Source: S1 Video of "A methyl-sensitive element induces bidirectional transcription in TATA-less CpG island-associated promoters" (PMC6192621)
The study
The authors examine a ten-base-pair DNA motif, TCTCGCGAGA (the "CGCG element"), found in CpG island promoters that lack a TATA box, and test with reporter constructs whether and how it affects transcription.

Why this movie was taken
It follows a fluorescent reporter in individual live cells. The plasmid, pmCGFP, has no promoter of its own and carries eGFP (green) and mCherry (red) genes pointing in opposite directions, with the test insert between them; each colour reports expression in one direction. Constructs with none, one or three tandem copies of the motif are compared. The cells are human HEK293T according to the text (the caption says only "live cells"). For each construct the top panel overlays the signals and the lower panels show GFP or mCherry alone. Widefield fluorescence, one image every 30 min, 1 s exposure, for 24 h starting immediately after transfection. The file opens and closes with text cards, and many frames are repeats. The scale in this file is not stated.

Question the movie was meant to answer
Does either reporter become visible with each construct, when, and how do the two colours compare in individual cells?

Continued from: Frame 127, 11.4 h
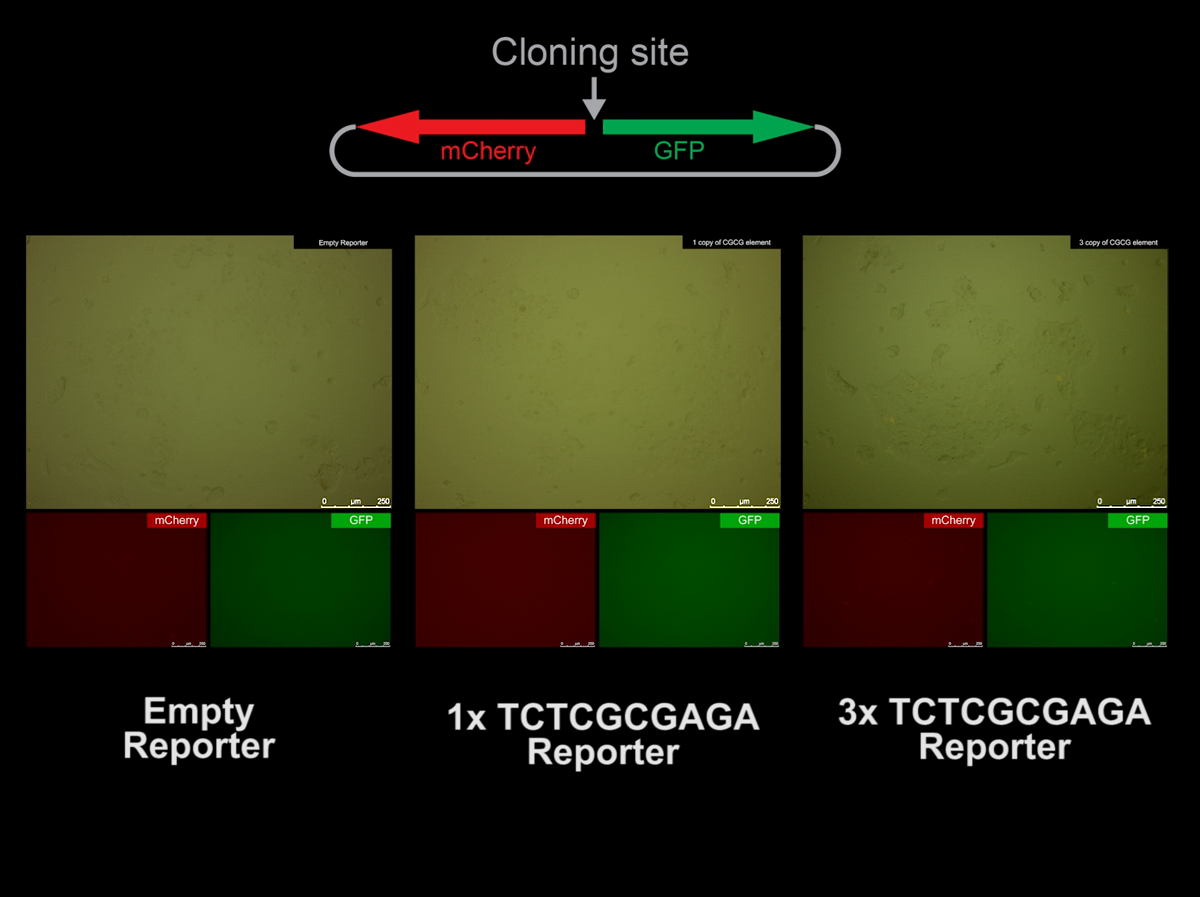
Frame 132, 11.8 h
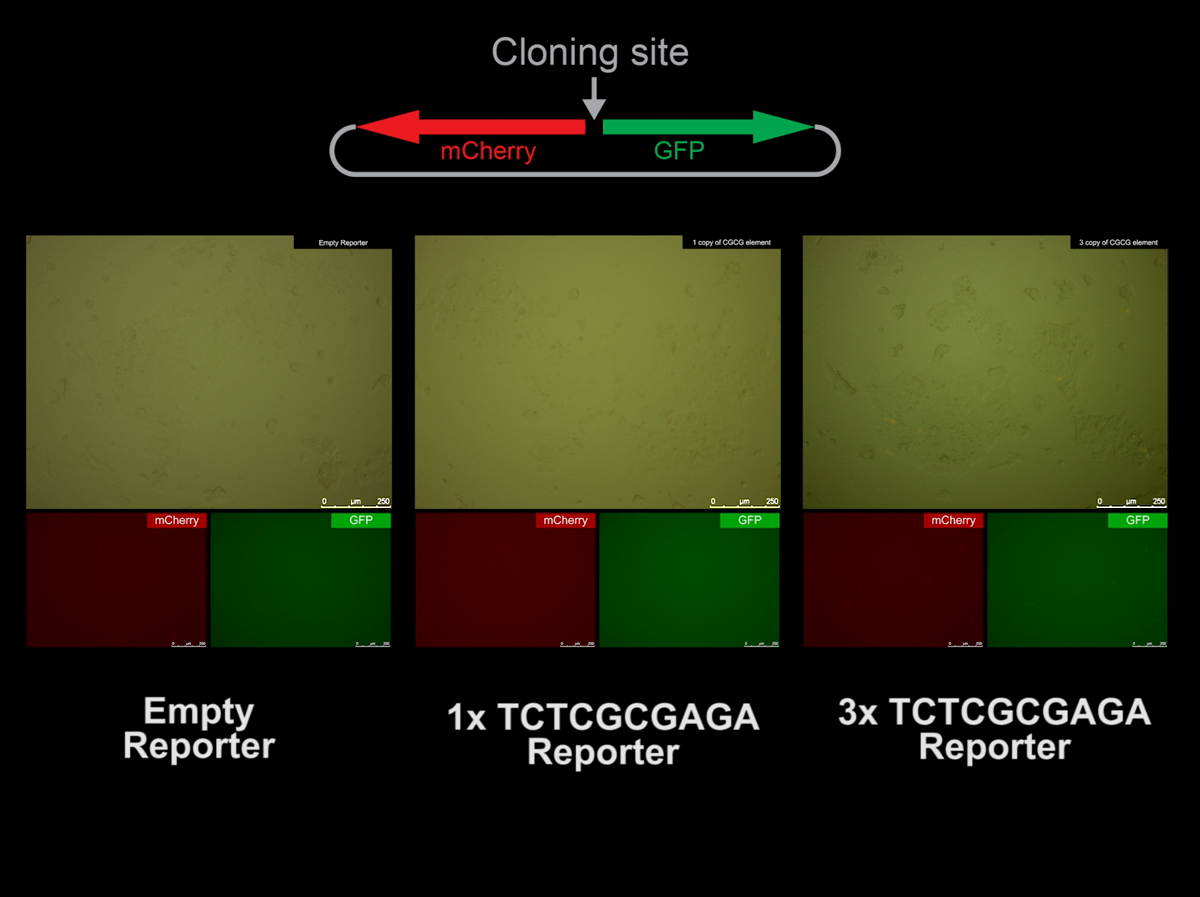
The three-copy cells go on building up both reporter proteins, and detectable expression spreads to more cells. About six cells are now distinct in mCherry and a similar number in GFP, at matching positions, spread over the broad central sheet, the neighbouring sheet, the group near the scale bar and the field's edge. A cell within the central sheet, on the side toward the neighbouring sheet, newly stands out in the overlay. Continuing transcription from plasmids already in the nucleus, plus translation of accumulated mRNA, would produce this slow, uneven rise, and the paired signals suggest that each of these cells transcribes the insert both ways.

The cells differ somewhat in the ratio of GFP to mCherry, which would not be expected if one panel merely showed bleed-through from the other, though these signals are still weak.

With zero or one copy, no cell clearly gains signal. Empty-reporter cells largely keep their positions with only small outline changes. One copy may be weaker or simply later; this interval cannot tell which.

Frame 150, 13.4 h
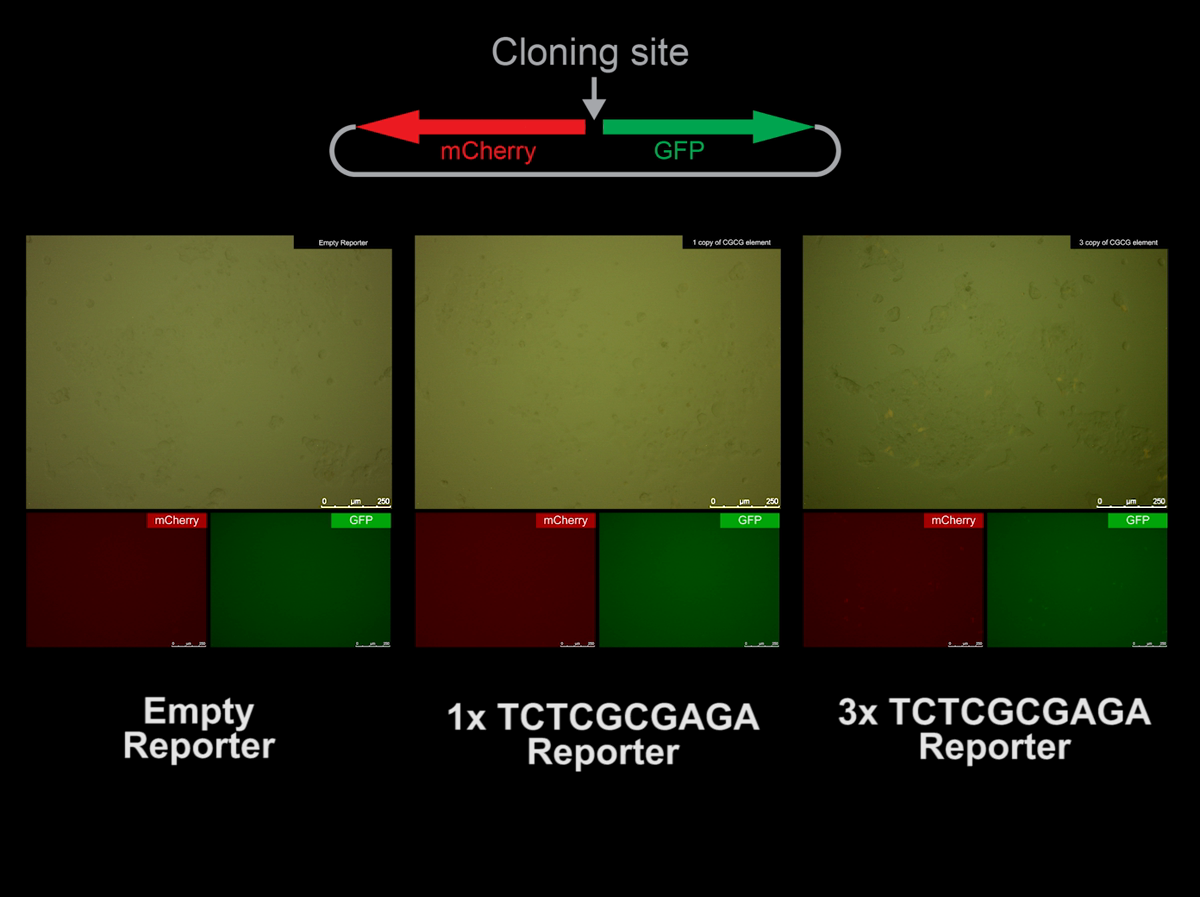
The three-copy cells are now making enough reporter for a scattered minority to stand out clearly. Over this interval the number of distinct points doubles to about twelve in mCherry and about as many in GFP, and nearly all are paired. The first cell, at the side of the broad central sheet away from the scale bar, roughly doubles its signal in mCherry and gains almost as much in GFP. Others join along the sheet's lower side, and a second glowing spot appears close to the established one in the neighbouring sheet. It could be a daughter cell sharing plasmid and protein or an independently transfected neighbour; no division is visible. This gain in brightness and number fits stable protein accumulating from ongoing motif-driven transcription.

The balance is not the same everywhere: a newcomer on the sheet's lower margin leans toward GFP, while the first cell leans toward mCherry. Both directions are therefore probably active in the same cells, with unequal output or maturation.

Zero- and one-copy cells still show no gain, so any one-copy activity remains below detection.

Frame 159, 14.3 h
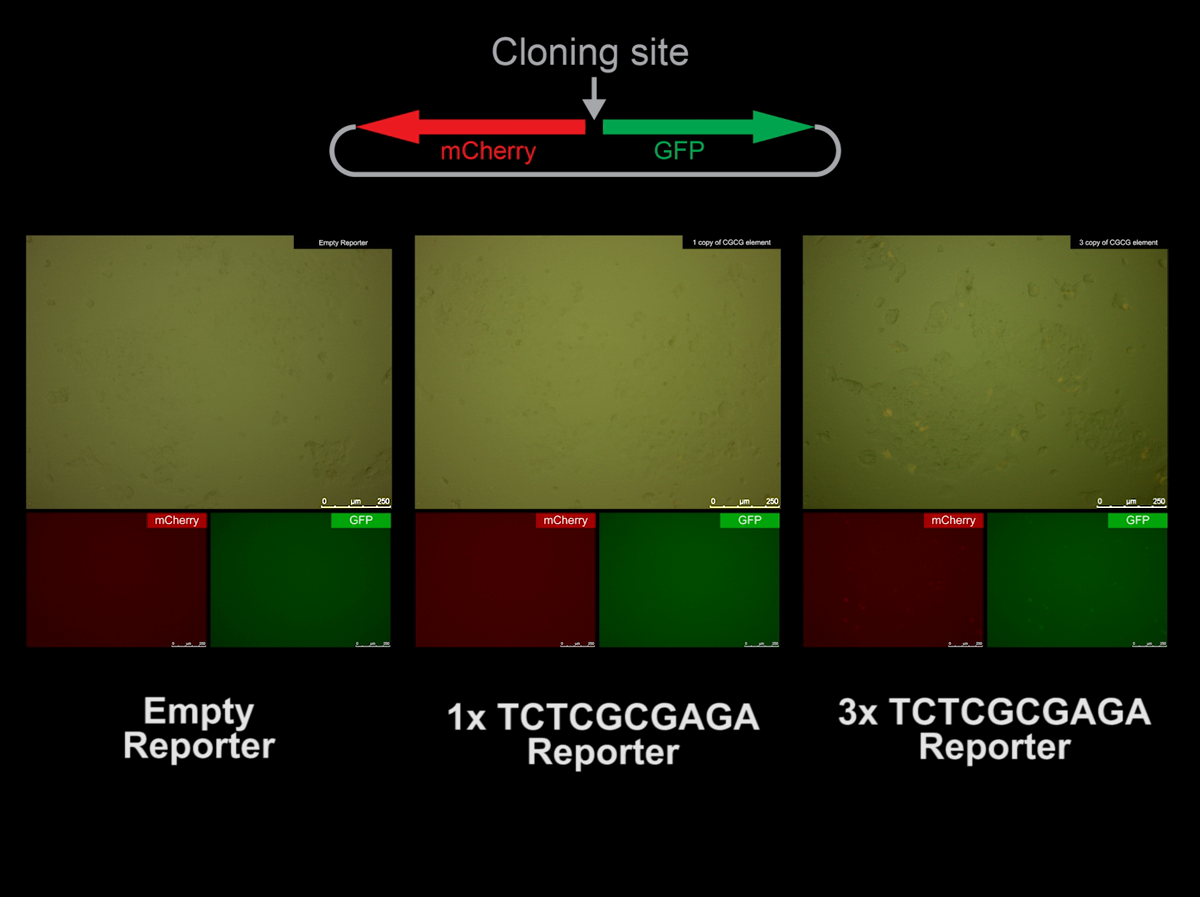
The three-copy cells keep adding to both reporters, and individual cells are still reaching visibility on separate schedules. Distinct points rise from about twelve to seventeen in mCherry, with a similar rise in GFP at corresponding positions. In the broad central sheet, established glowing cells persist, those away from the scale bar form a more distinct cluster, and a cell on the side toward the scale bar, only weakly visible at 13.4 h, stands out by the end in both panels. Continued transcription and translation of stable proteins explain this stepwise gain better than a sudden, shared activation. The glowing cells also shift and change outline slightly, as attached living cells do and fixed debris would not.

That cell has nearly as much GFP signal as mCherry, whereas the first cell to light up has only about half as much. Because the ratio differs between cells, simple bleed-through from one panel into the other is unlikely to explain the pairing, and transcription both ways within single cells becomes the better reading.

Cells with zero or one copy remain attached without clear signal, so one copy still cannot be distinguished from none.

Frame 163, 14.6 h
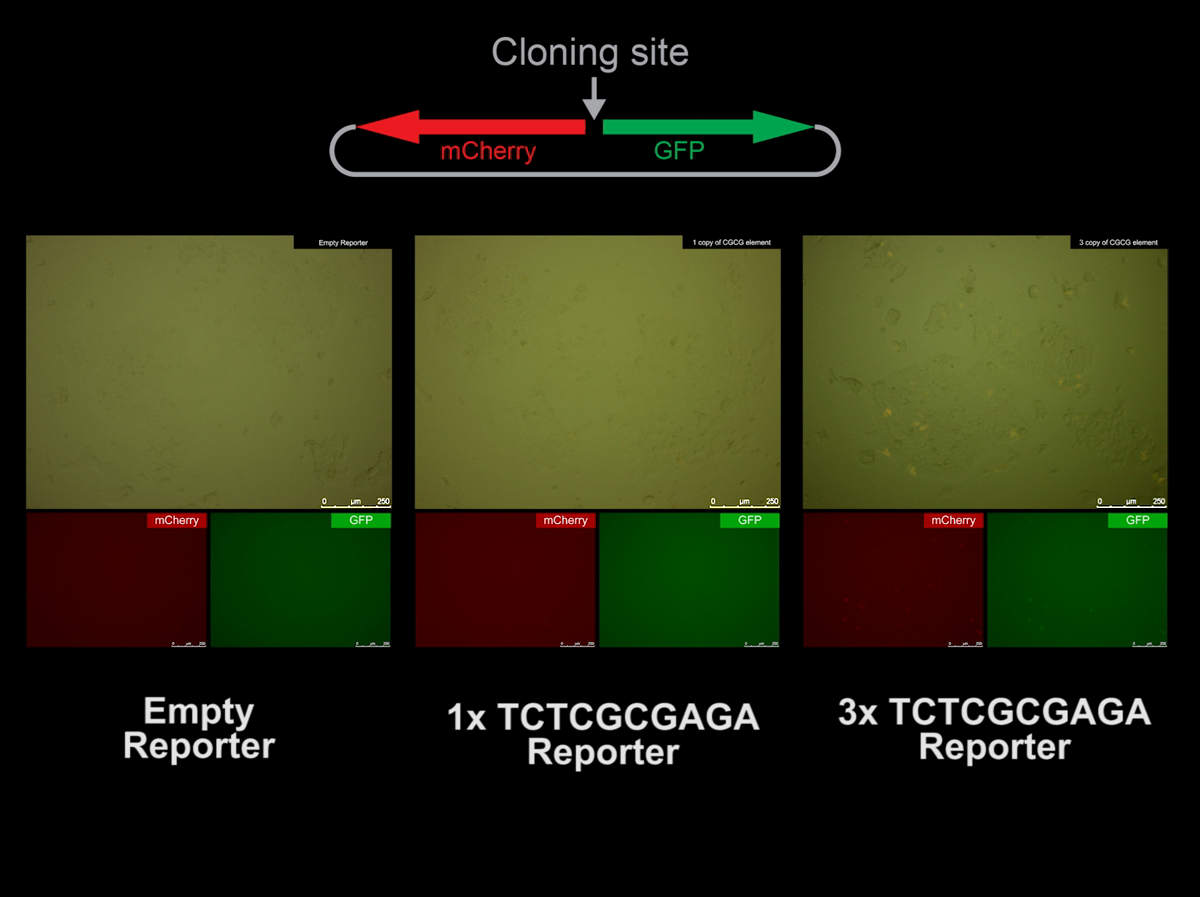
The one-copy cells are reaching the detection threshold for the first time. A cell near the scale bar, in the overlay and at the matching place in the mCherry panel, rises just above background. Other faint mCherry-leaning tints appear among nearby cells and in the sheet toward the opposite corner, but only this one is distinct in a single-reporter panel, and GFP shows no convincing match. If it persists, a single motif supports weak transcription, with protein accumulating more slowly than with three copies: this is about twelve images, or 6 h at the stated 30 min per image, after the first three-copy cell. For now the evidence is marginal, and refraction at cell edges could contribute. Empty-reporter cells show no comparable gain.

The three-copy cells keep their lead. Nearly twenty cells are distinct in mCherry, many of them also in GFP, and the established cells in the broad central sheet hold or gain slightly, as expected if stable protein is still adding up.

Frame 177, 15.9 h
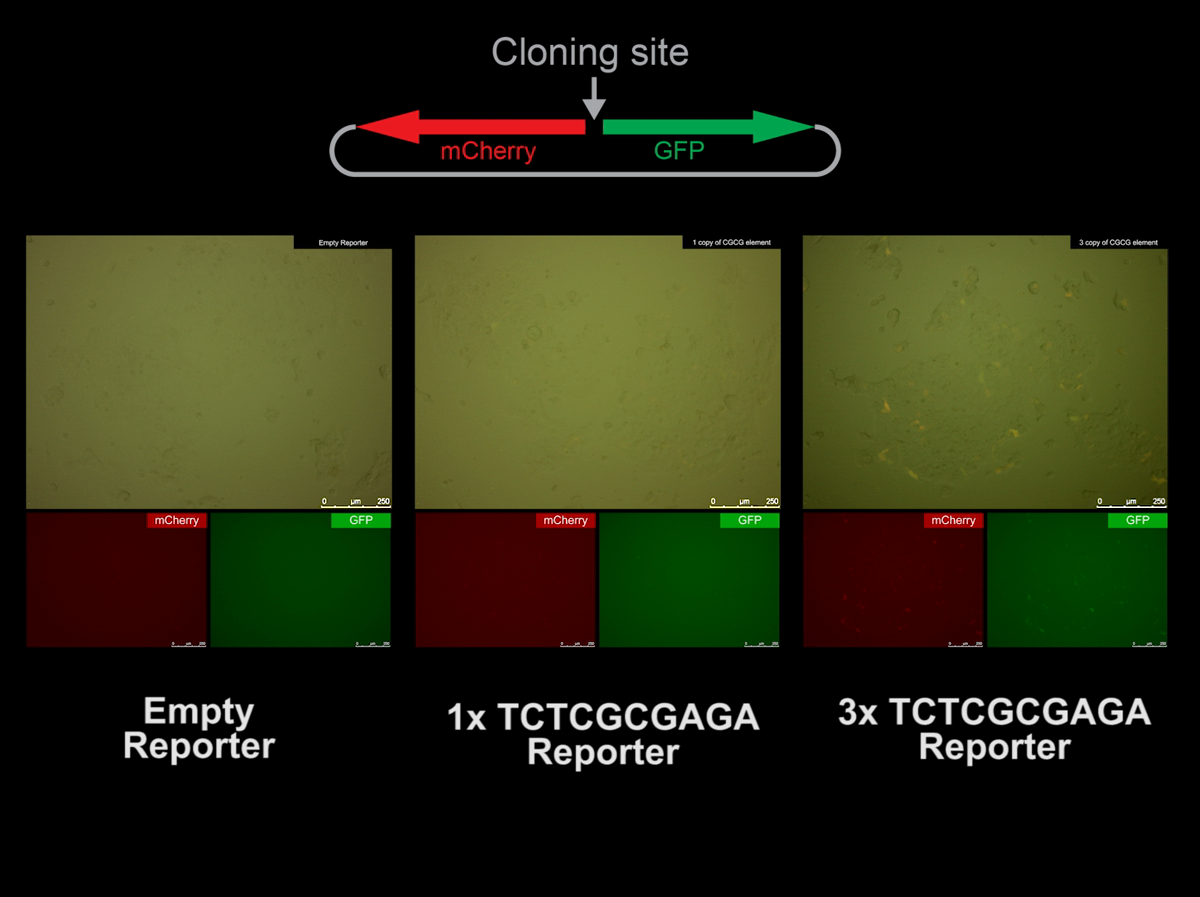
The three-copy cells now show strong, paired expression of both reporters. Nearly all of about thirty cells distinct in mCherry have a GFP match. The brightest mCherry-leaning cell, at the side of the broad central sheet away from the scale bar, has about half as much signal in GFP. The balanced cell across the sheet, toward the scale bar, has relatively more. Among bright cells this ratio varies about twofold, so bleed-through of one reporter into the other panel cannot account for the pairing. Chance differences in initiation, mRNA output or maturation could cause the variation. A faint cell near the middle of the sheet appears with GFP ahead of mCherry.

Established cells brighten, as expected from continued accumulation at differing plasmid doses, and the brightest cell elongates. The sheets themselves spread and narrow the gap between the central sheet and its neighbour.

One-copy cells now give convincing matches: about five are distinct in mCherry, most with GFP, including a cell with a clear GFP point. Single-motif activity is therefore probable, weak and in both directions. A round body about 60 µm across in that field also shows faint GFP, of uncertain origin. Empty-reporter cells show no gain.

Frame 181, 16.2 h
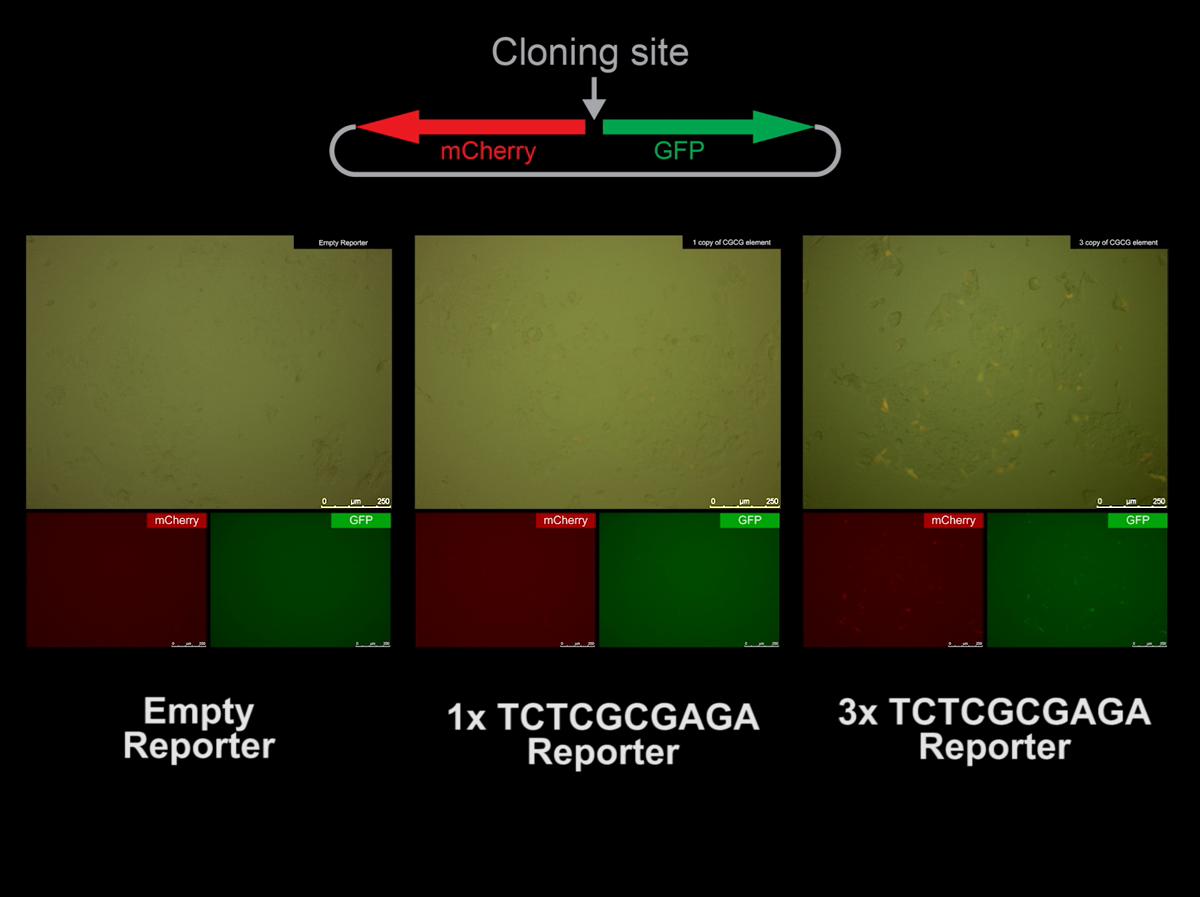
The three-copy cells keep gaining both reporters even over this single image step. The brightest mCherry-leaning cell and the balanced cell across the broad central sheet each brighten in mCherry and GFP, and the faint GFP-leaning cell near the middle of the sheet roughly doubles its mCherry while its GFP rises slightly. Its early excess of GFP may therefore partly reflect mCherry protein maturing or accumulating later, rather than a fixed preference for one direction. Most other cells hold, as expected of stable proteins.

In the one-copy field, the few expressing cells persist. A cell hugging the large round body glows mainly in mCherry, and a GFP-leaning cell in the same sheet has clear points in both panels. Their persistence at matching places supports weak single-motif output in both directions. The round body keeps its faint GFP.

Empty-reporter cells remain attached without reporter gain; softer outlines across that field suggest that focus contributes to their small changes of shape.

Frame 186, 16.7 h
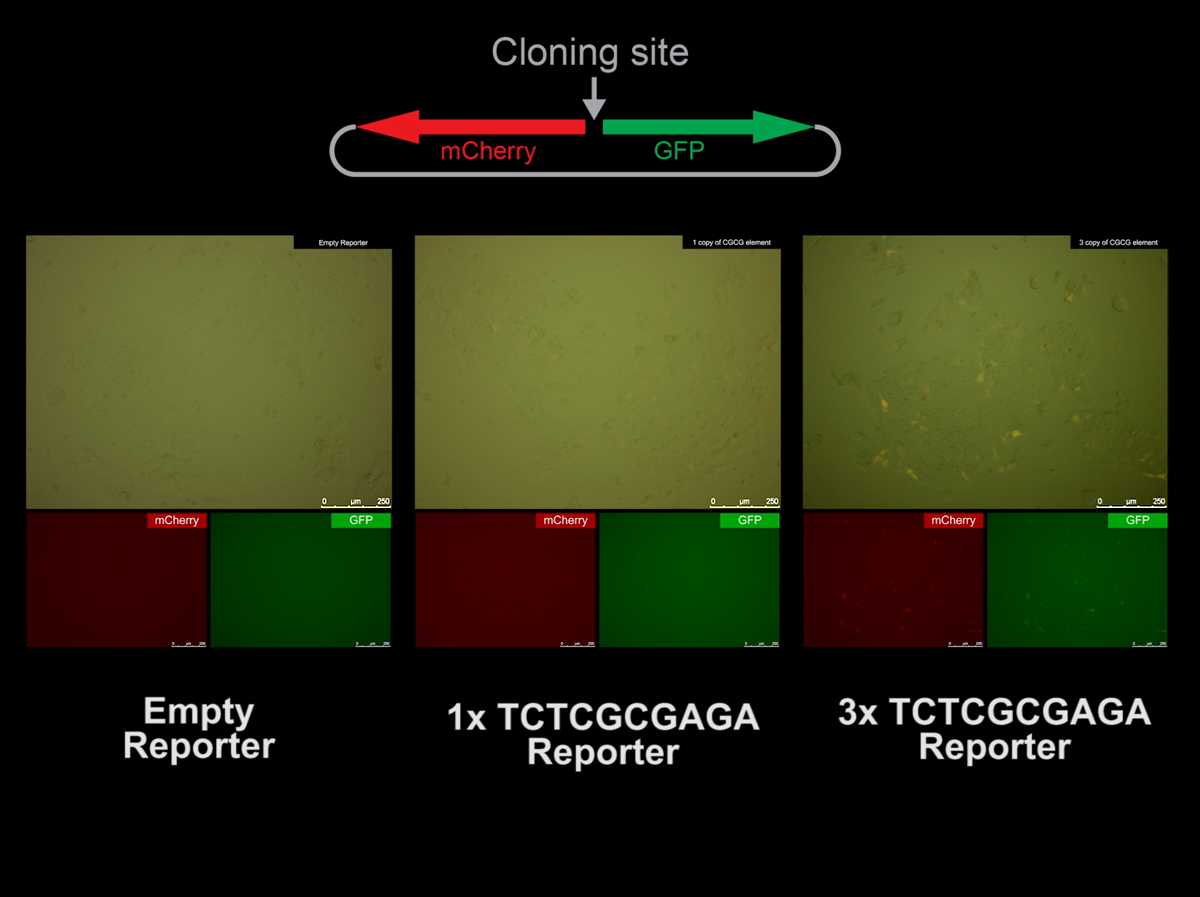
The three-copy cells are producing more of both reporters. Points increase in the mCherry and the GFP panel alike, to about forty in each. The brightest mCherry-leaning cell, the balanced cell across the broad central sheet and isolated cells beyond it all have matches in both panels. Bleed-through alone would tend to give a similar ratio everywhere, yet a cell near the sheet's middle, with a compact body and thin process, gives about equal GFP and mCherry signal, whereas the brightest cell gives about twice as much mCherry as GFP. Both directions are therefore active, with a balance that varies from cell to cell, probably through uneven initiation, mRNA yield or maturation.

In the one-copy field, about seven cells are now distinct in mCherry and several of them in GFP. The cell beside the large round body persists, and the body's own GFP becomes slightly clearer. One copy therefore probably drives weak output both ways. Empty-reporter cells show no gain, so detectable output still depends on the motif in these fields.

